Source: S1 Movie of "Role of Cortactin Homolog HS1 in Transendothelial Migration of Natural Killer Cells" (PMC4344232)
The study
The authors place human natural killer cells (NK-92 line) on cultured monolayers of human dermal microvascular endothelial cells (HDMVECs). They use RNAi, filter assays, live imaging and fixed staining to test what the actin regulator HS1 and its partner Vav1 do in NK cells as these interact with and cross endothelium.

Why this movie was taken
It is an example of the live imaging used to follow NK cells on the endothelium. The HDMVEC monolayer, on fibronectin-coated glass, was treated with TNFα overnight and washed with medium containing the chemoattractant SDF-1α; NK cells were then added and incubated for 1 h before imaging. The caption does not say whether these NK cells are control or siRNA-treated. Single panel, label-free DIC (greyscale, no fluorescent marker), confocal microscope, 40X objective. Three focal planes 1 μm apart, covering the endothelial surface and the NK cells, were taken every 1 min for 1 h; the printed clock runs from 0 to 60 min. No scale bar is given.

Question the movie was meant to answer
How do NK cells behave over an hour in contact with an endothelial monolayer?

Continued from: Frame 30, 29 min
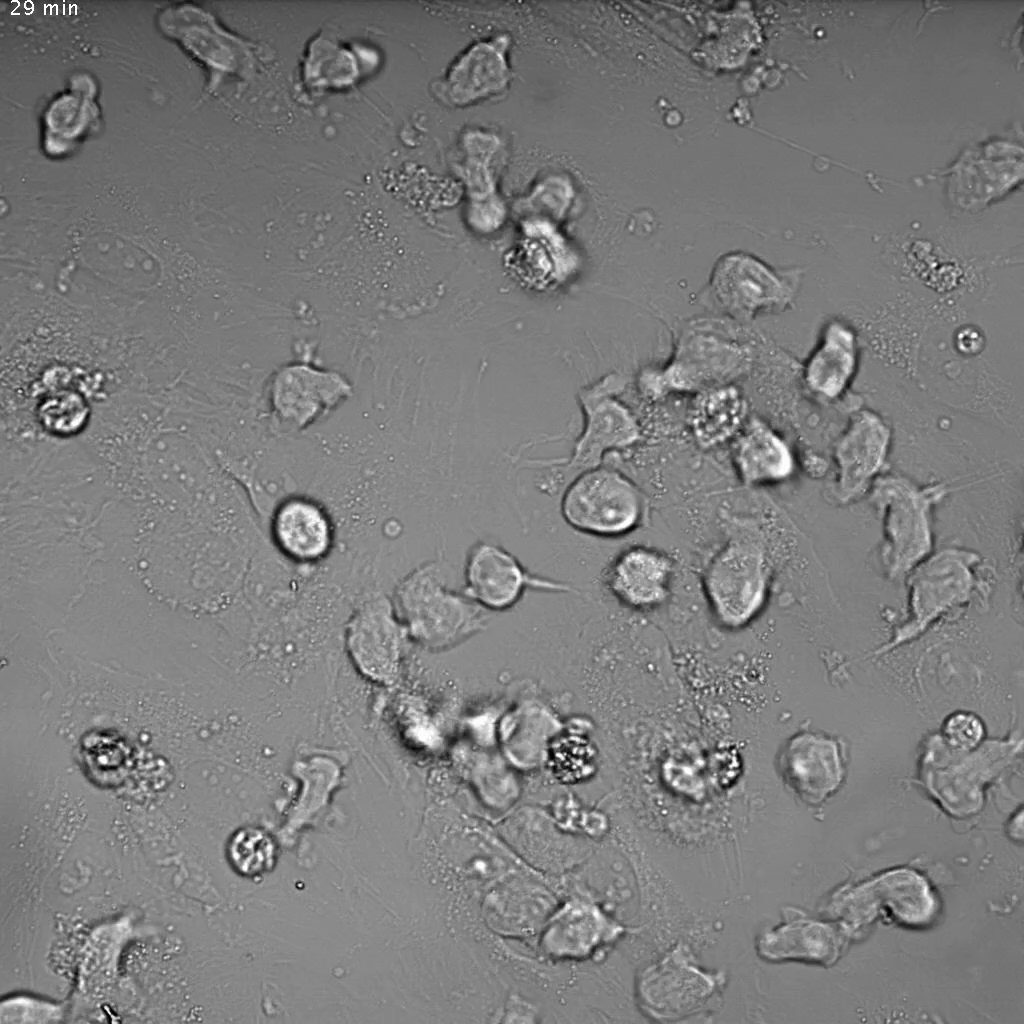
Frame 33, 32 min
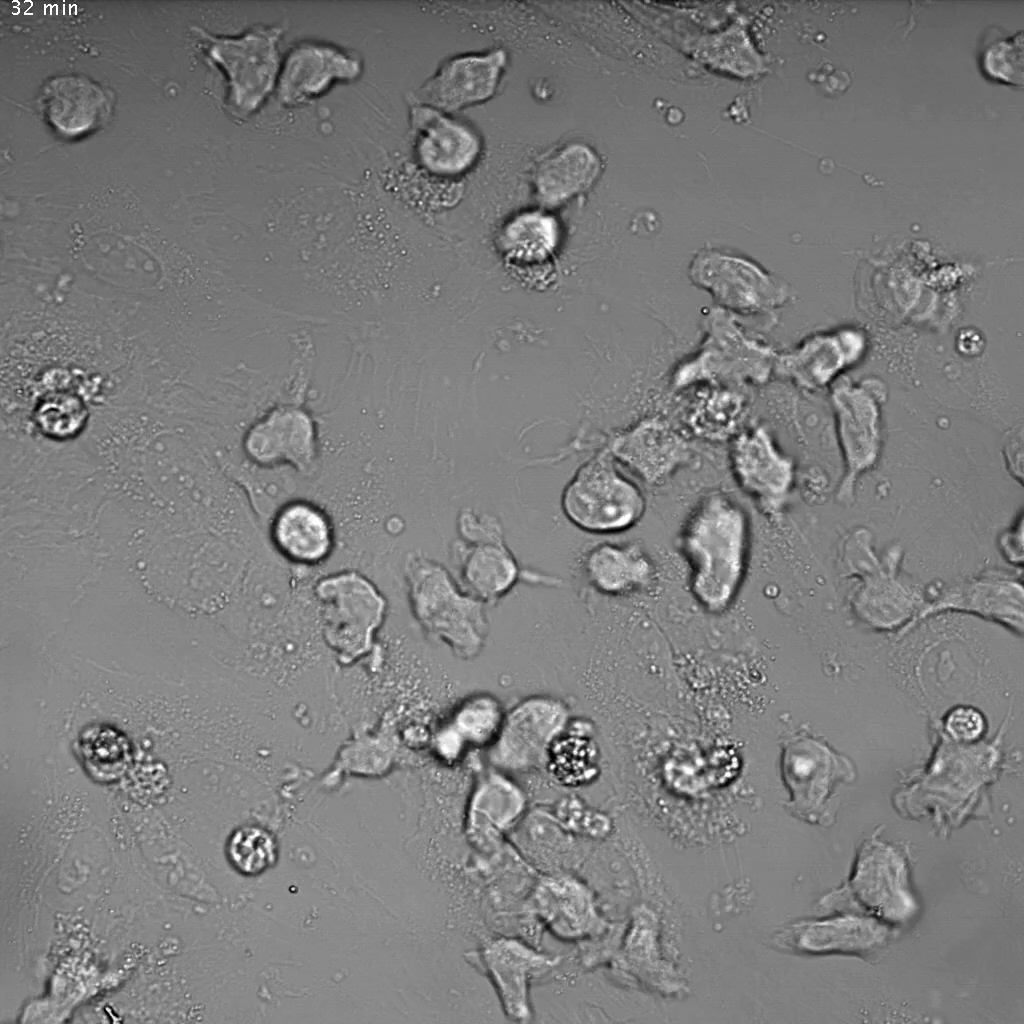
The NK cells repeatedly turn toward or onto granular, probably dying bodies. In the upper right, one NK cell stretches down to such a body within two minutes; by 32 min it has lost its dark rim altogether and is a broad, faint sheet with concentric folds around the body's edge. A cell slipping under the endothelium beside the body would look like this, but a minute-long, very thin spread on top remains possible. The two-lobed upper-middle cell bends to a different body and rounds there, having just left the first. These visits strengthen the case for debris-derived cues or stickiness, but crowding and chance still fit, and no uptake is visible.

In the centre, the smaller cell extends a narrow front upward, withdraws it within a minute and flattens between its oval neighbour and the debris. Its old rear fibres stay behind, showing how long adhesions can outlast a front. The spiked cell extends a new lobe away from its unmoved spike, supporting a retraction fibre. To its right, a refractile cell rounds, briefly raises part of its body out of focus, then elongates in place, probably through cortical contraction and repolarisation.

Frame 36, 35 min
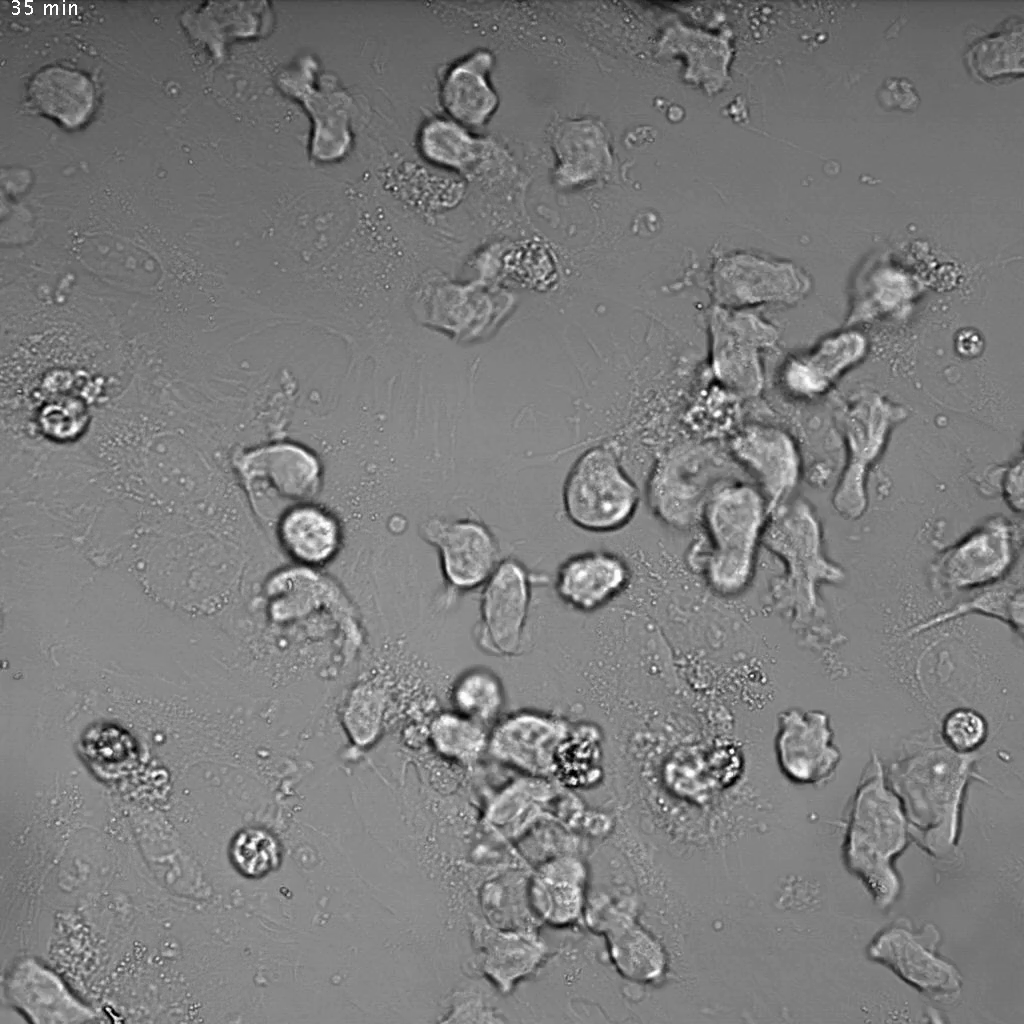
The NK cells treat granular, probably dying bodies as stops they can leave rather than firm targets. The upper-middle visitor flattens over and around its body, then leaves within about a minute as a thin, ruffled sheet, still linked at the rear. The upper-right cell pulls its sheet back into a refractile body but stays in contact. Both granular bodies remain, so brief adhesive probing explains this better than uptake.

In the centre, the smaller cell slides off its oval neighbour and fans out against the cells beyond. A ruffled cell from the right compacts, trails a tail, then joins that group, moving over one diameter in three minutes. The spiked cell withdraws its new lobe and elongates the opposite way while the spike stays near its old position, further favouring a retraction fibre.

The lower-right pair separates, one partner meeting another cell. The left refractile cell stays rounded as neighbours stretch against it. Where cells overlap, thin sheets could lie under endothelium, but no crossing is resolved.

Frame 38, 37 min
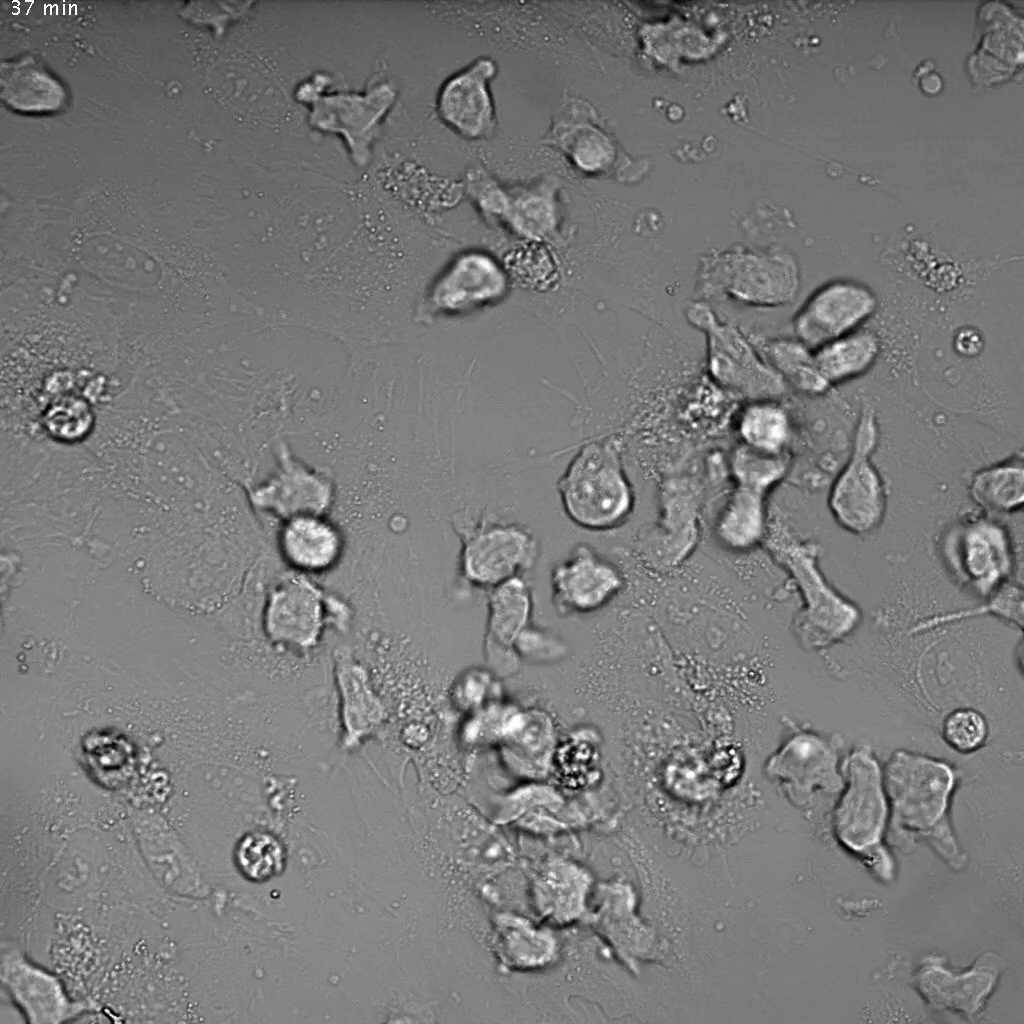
The NK cells can reverse their front–rear axis without first rounding completely. At the right, a forked cell's mass shifts into its narrow lower knob until the former broad end is a thin tail. Contraction at the old front, with protrusion and adhesion at the other end, would explain this. The ragged cell nearby first pushes out a narrow front, then moves its body in about one diameter, still tethered at the rear.

In the same group, two NK cells bunch into a tall, partly out-of-focus stack, favouring piling up. The broad cell beside them contracts, then apparently becomes a very thin, curved sheet; it could be under endothelium, but no entry is resolved.

Visits to debris continue to turn over: the upper-middle visitor compacts and rounds near its granular body as another NK cell crawls in on the opposite side, and the upper-right visitor leaves its body to join neighbours. Both bodies remain, again giving no sign of uptake.

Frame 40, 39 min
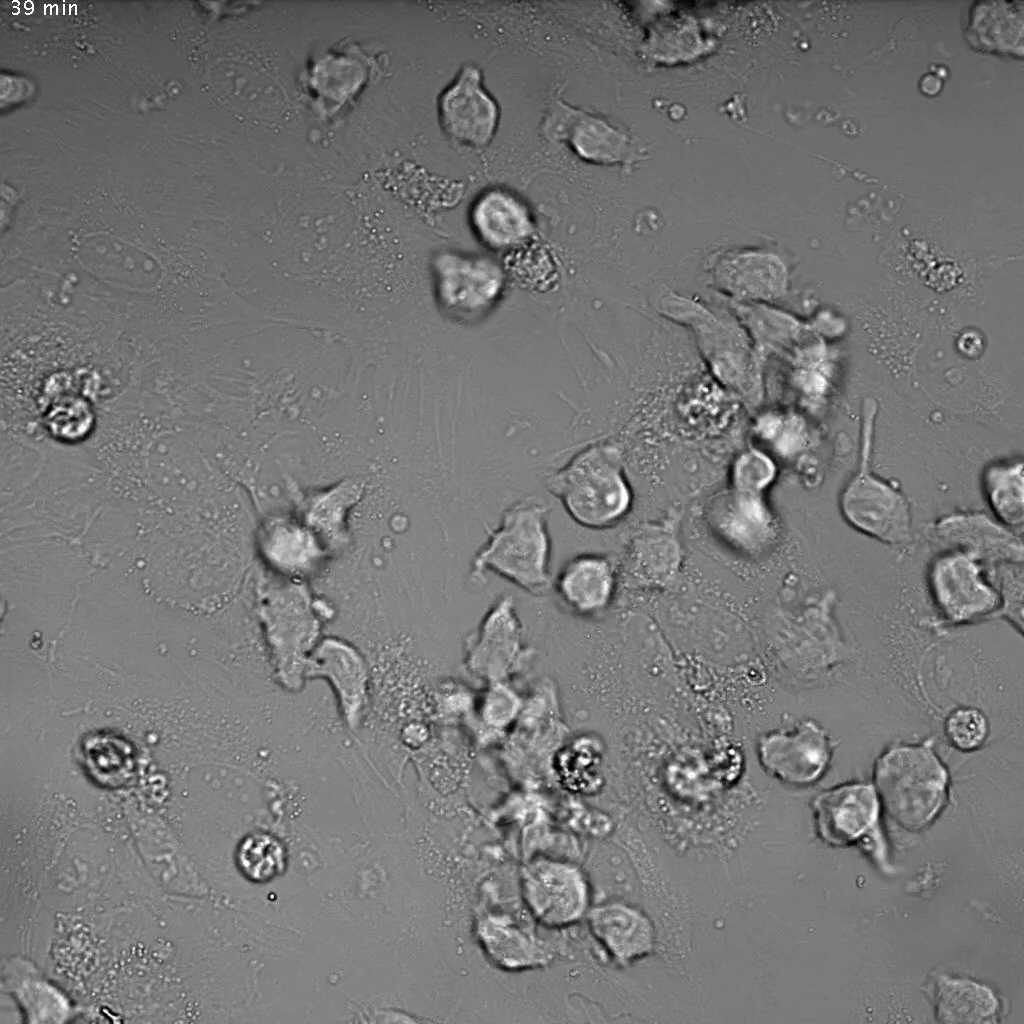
The NK cells swing between compact and extremely thin shapes within a minute. The curved sheet below the stacked cells regains bulk and then flattens again nearby. The knobbed crawler to its right follows the same course: it first gathers into a compact body, then spreads into a barely visible, ruffled sheet. Rapid cortical relaxation with new Arp2/3-driven protrusion would fit. So would short excursions partly beneath endothelium, because a cell coming back up also regains bulk; with no gap or raised knob seen here, the two cannot be told apart.

In the upper-right group, two smooth-edged cells become ragged and partly out of focus as the pile grows. On the left, the long-rounded cell shifts and blurs as its neighbour slides past, probably being displaced or lifted rather than starting to crawl.

The teardrop cell advances while its tail draws into a thin strand, again showing slow rear release. Beside the upper-middle granular body, the ruffled visitor rounds and the other rises slightly; both stay, and the body persists.

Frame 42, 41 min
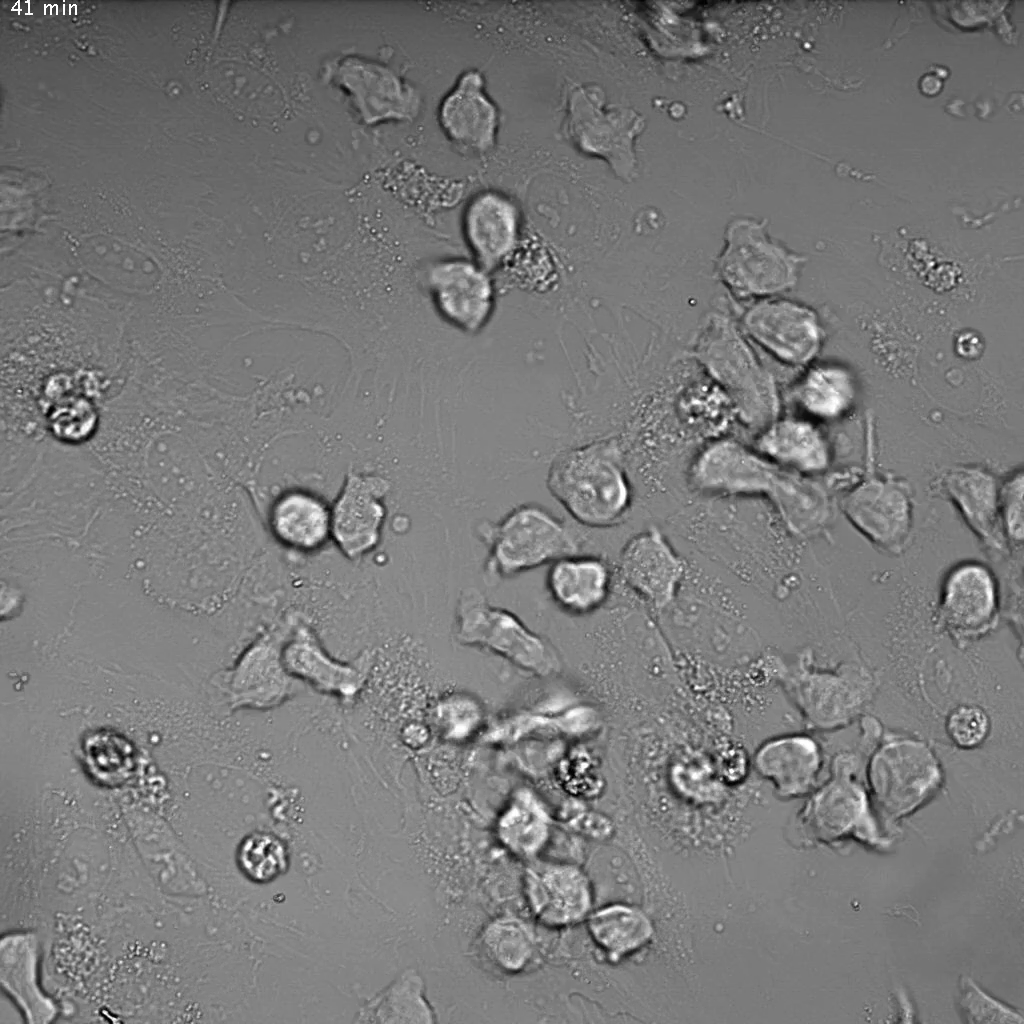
The NK cell pile in the upper-right group comes apart rather than disappearing into the endothelium. Its blurred, waisted member bulges sideways by 40 min, then flattens into a long cell reaching toward the teardrop cell, while cells above become separately outlined. New substrate contacts probably let the NK cells spread out of the stack, supporting piling up over crossing.

The left refractile cell likewise returns to focus as a smooth sphere once its lower neighbours pull away, so it was probably displaced or lifted.

The barely visible, ruffled crawler travels about one compact-cell diameter toward the lower-right group, showing that extreme flattening does not prevent migration. It could still be partly beneath endothelium. In contrast, the faint central cell regains a clear outline in place.

Beside the upper-middle granular body, one NK cell extends a narrow lobe and withdraws it within a minute. Both visitors stay, consistent with repeated probing without net travel.

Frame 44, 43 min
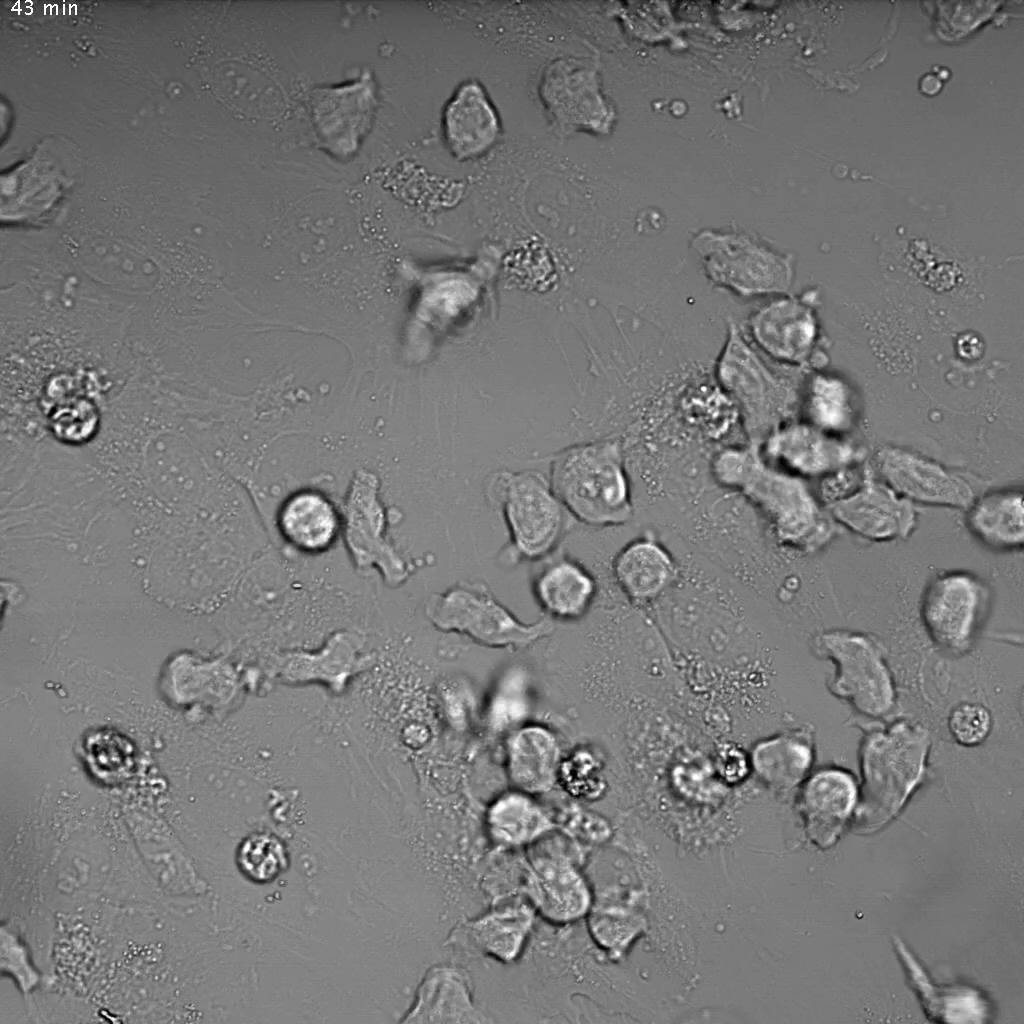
The NK cells pile onto one another and spread out again, which accounts for several hidden outlines without endothelial crossing. Beside the upper-middle granular body, the two visitors overlap by 42 min and become one tall, out-of-focus mass by 43 min. One has probably climbed onto the other, with a process still reaching the debris, though their separate borders are lost. In the lower-central cluster, the arched cell gathers into an upright, blurred body, leaving a clear oval NK cell below; the arched cell had been partly covering it.

The barely visible crawler near the lower-right group compacts within a minute, then becomes a sharply edged crescent. It has either drawn in a thin sheet on top or come back from a shallow excursion under endothelium.

In the centre, a thin cell rounds at the end of a fine line that runs to nearby debris. The line was there before the cell arrived, so it is probably an endothelial border or an older fibre rather than a tether that this cell made. The teardrop cell's long strand, by contrast, was drawn out by its own rear and disappears by 43 min, probably through release and retraction.

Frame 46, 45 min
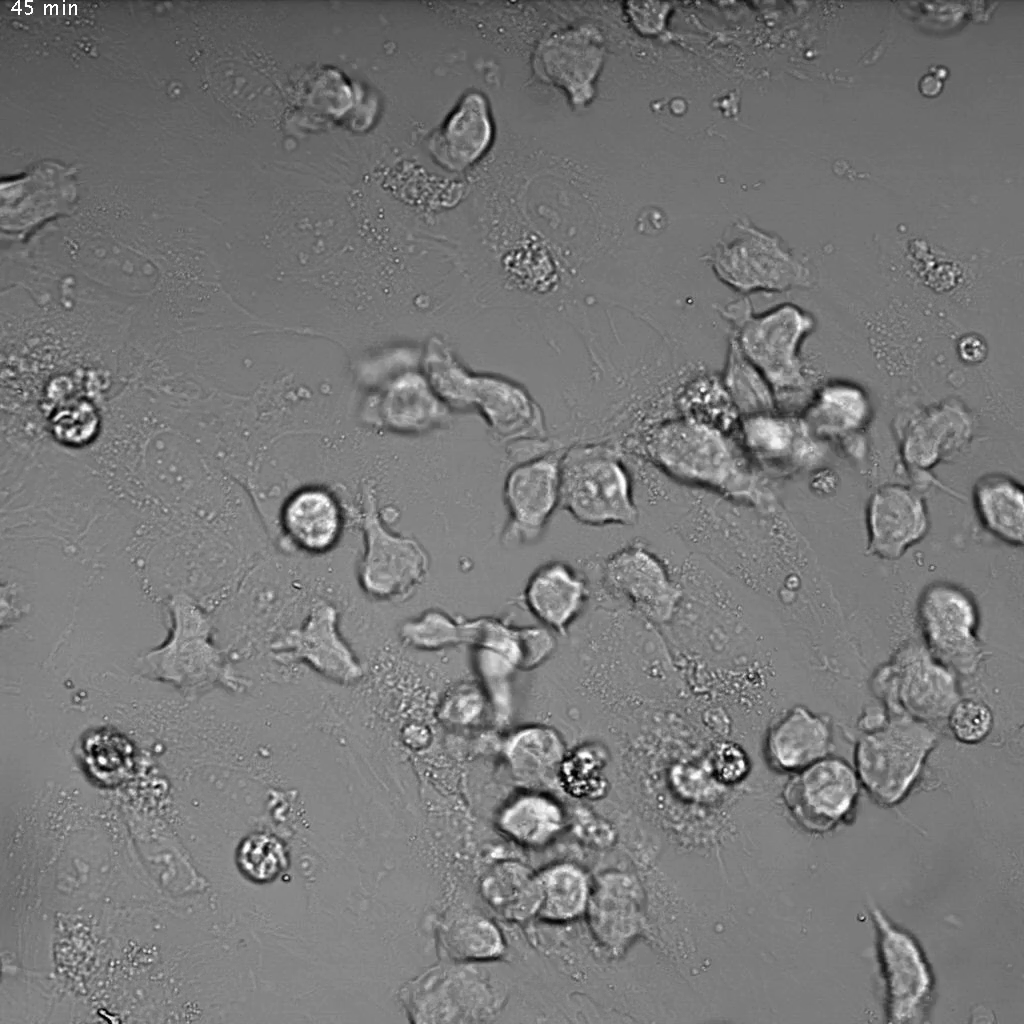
The NK cells by the upper-middle granular body let go of it and unstack, confirming that the tall mass was NK cells piled on each other. The mass pulls off the debris by 44 min, then by 45 min resolves into a rounded cell, a blurred raised part and a waisted cell stretching toward the central oval pair. The blurred part could be a third cell. The debris remains, so this looks like temporary adhesion rather than uptake.

Below, the upright NK cell bends up to meet the elongated cell above and overlaps it, probably using its neighbour as a substrate.

The central cell beside the fine line flattens again within a minute while the line stays unchanged, so its rounding and spreading do not visibly pull on it. On the left, the end-to-end pair separates and each cell becomes angular, as if several fronts compete; beside the unmoved refractile sphere, a neighbour shifts its bulk away and leaves a narrow tail. No new entry through the endothelium is seen in this interval.

